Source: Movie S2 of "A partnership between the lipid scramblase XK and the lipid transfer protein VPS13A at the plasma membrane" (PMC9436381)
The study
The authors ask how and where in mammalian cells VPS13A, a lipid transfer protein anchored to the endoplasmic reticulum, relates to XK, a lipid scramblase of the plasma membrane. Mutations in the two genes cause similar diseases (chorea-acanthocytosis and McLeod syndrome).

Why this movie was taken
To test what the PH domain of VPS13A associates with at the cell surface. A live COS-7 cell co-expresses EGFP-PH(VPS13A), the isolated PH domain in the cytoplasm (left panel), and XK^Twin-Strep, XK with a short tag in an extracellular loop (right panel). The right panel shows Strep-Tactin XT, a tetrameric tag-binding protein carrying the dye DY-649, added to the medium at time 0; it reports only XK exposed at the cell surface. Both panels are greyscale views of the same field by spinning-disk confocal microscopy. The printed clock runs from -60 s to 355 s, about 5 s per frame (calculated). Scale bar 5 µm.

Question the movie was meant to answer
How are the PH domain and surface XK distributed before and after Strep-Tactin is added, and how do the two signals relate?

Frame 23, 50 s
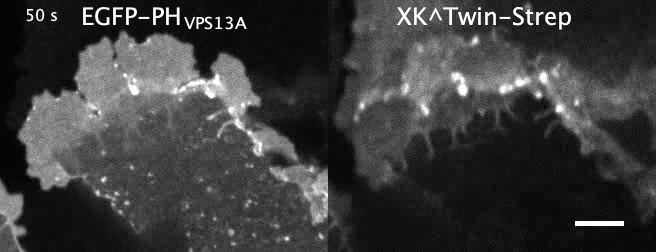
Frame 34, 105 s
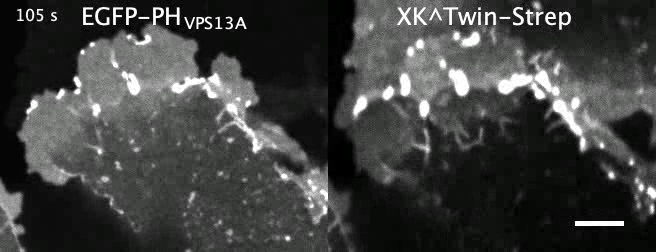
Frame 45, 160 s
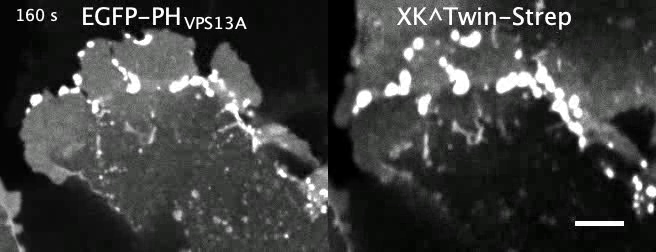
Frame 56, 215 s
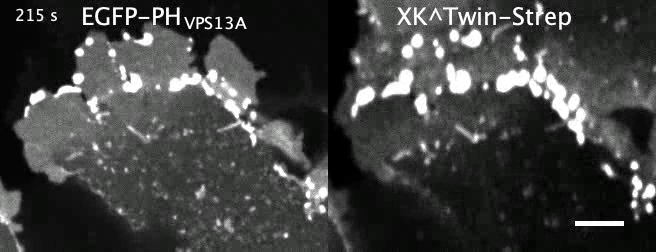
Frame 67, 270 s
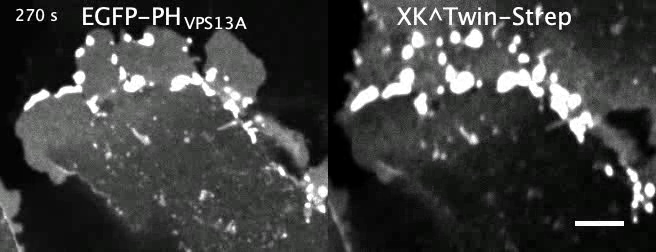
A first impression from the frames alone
XK and PH cluster at the cell-cell contact and spare the free edge. Frames: dense XK patches with matching PH line the lobe rims, clefts and margin facing the neighbour. The free left and lower edge stays almost bare, although PH covered it before probe and XK is faintly labelled there. Knowledge: tetrameric Strep-Tactin can join tags on one membrane or on two apposed membranes. Inference: bridging in trans between XK on two cells may trap XK at the contact and draw cytosolic PH to it, so the assay may make an artificial adhesion zone. Folded membrane or contact actin are alternatives.

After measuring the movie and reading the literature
Tagged XK clumps mainly where two cells touch
In one pair of overlapping cells, a four-armed probe gathers the membrane protein XK, with its inner partner, into large patches mostly along the borders of the overlap, while the left and lower edge facing empty glass stays bare; why is untested.

No condition in this movie removes the tag from the neighbour, isolates the cell or uses a monovalent probe, so the cause is untested. The placement is measured, in one cell pair.

A second cell lies above and to the right. It carries as much Strep-Tactin as the main cell (82-91 against 72) but almost no EGFP-PH (17 against about 135). The lamellae overlap: in one column probe signal is 82 on the neighbour, about 120 in the overlap and about 72 on the main cell.

At frame 83, 14 of 19 large XK patches lie in or along the borders of the overlap, 4 at a lower-right margin whose contact status cannot be read, 1 in the body and none on the free left/lower edge. At frame 67 saturated XK covers 73% of the contact outline against 6% of the free outline; for PH 59% and 6%. On one lobe, rim XK relative to its interior climbs from 2.3 to 4.7 facing the neighbour and stays at 0.65-0.86 on the labelled free side. Spots elsewhere are mostly small (median 0.4-0.6 against 3.7 µm²).

The pattern is not uniform. The left/top contact rim fills to 93-95%, but the right contact rim only to 5-33%. The overlap interior stays mostly diffuse. One transient patch appears on the neighbour's free edge.

Trans bridging by a tetravalent probe would trap XK where cells touch and is the leading reading, at even odds. Stacked membrane alone gives about 1.7-fold. Pre-existing junctions, folds or contact actin remain a serious rival, because PH was already bright at inner, margin and cleft sites before probe; rim A-D and top sites were not enriched.

The source paper presents the clustering as proof that PH binds XK at the plasma membrane and draws one membrane. The passages and legends read do not mention cell contact. SI Fig. S4A, another field, shows most clusters in or beside an apparent overlap, without Lyn11 enrichment; but one cell there looks XK-poor and one cluster at 180 s borders empty space.

The nearest known result is tetrameric LecA accumulating at vesicle contacts; tetrameric streptavidin also aggregates tagged surface proteins. This is probably a cellular case of a known effect. It leaves the XK-PH conclusion intact and suggests, without showing, that large patches depend on a tagged neighbour. The deciding test is tagged cells beside untagged ones, or isolated, with tetravalent and monovalent probes.

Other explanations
1) Cis clusters held at pre-existing junctions, ruffles or contact actin (0.3). For: PH was bright before probe at inner, margin and cleft sites; patches follow borders, not the overlap interior; the right rim is bare. Against: rim A-D and top E not enriched; Lyn11 does not co-cluster in S4A. Actin was not imaged.
2) Cis clusters moved by lamellar flow and stalled at the contact (0.12). For: diffuse XK falls in lobe and neighbour, though bleaching or probe loss could do this. Against: patches appear at the rim by frames 20-25. Flow was not measured.
3) Two stacked membranes as the whole cause (below 0.03): about 1.7x against more than 4x.
4) Poor probe access, low XK or focus at the free edge (0.05): fails at the well-labelled left lobe, may contribute at the dim lower edge.
5) Display artefact (below 0.02): the relative test agrees.

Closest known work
Nearest opened: PMC5792463 (passages): tetrameric LecA crosslinks glycolipid vesicles, accumulates at interfaces, uniform on isolated vesicles. Same trapping logic; differs in being lipid vesicles with no cytosolic partner. PMC4799371 (passages): tetrameric streptavidin and antibody aggregate tagged neuroligin into small clusters, monomeric does not; in the passages read, no bridging between cells by the probe. PMC9436381 (source, passages): same data, no contact reading. PMC13178662 (passages): XK-VPS13A interface, no Strep-Tactin clustering found. PMC10748539 could not be opened. Left as new: a protein-tag probe in living cells, with a cytosolic domain co-gathering at the contact, in one cell pair.

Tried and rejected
Rejected: saturation as the cause; membrane doubling as whole cause; unlabelled free left edge. Not settled: pre-enrichment, weak overall (149 versus 141) but clear at inner, margin and cleft sites. Came out against: splitting the contact outline showed the right rim mostly bare, so a uniform contact effect is dropped. PH lag behind XK not used (different thresholds and display). Other literature searches surfaced no cell-cell precedent with tetravalent streptavidin; a limited search.

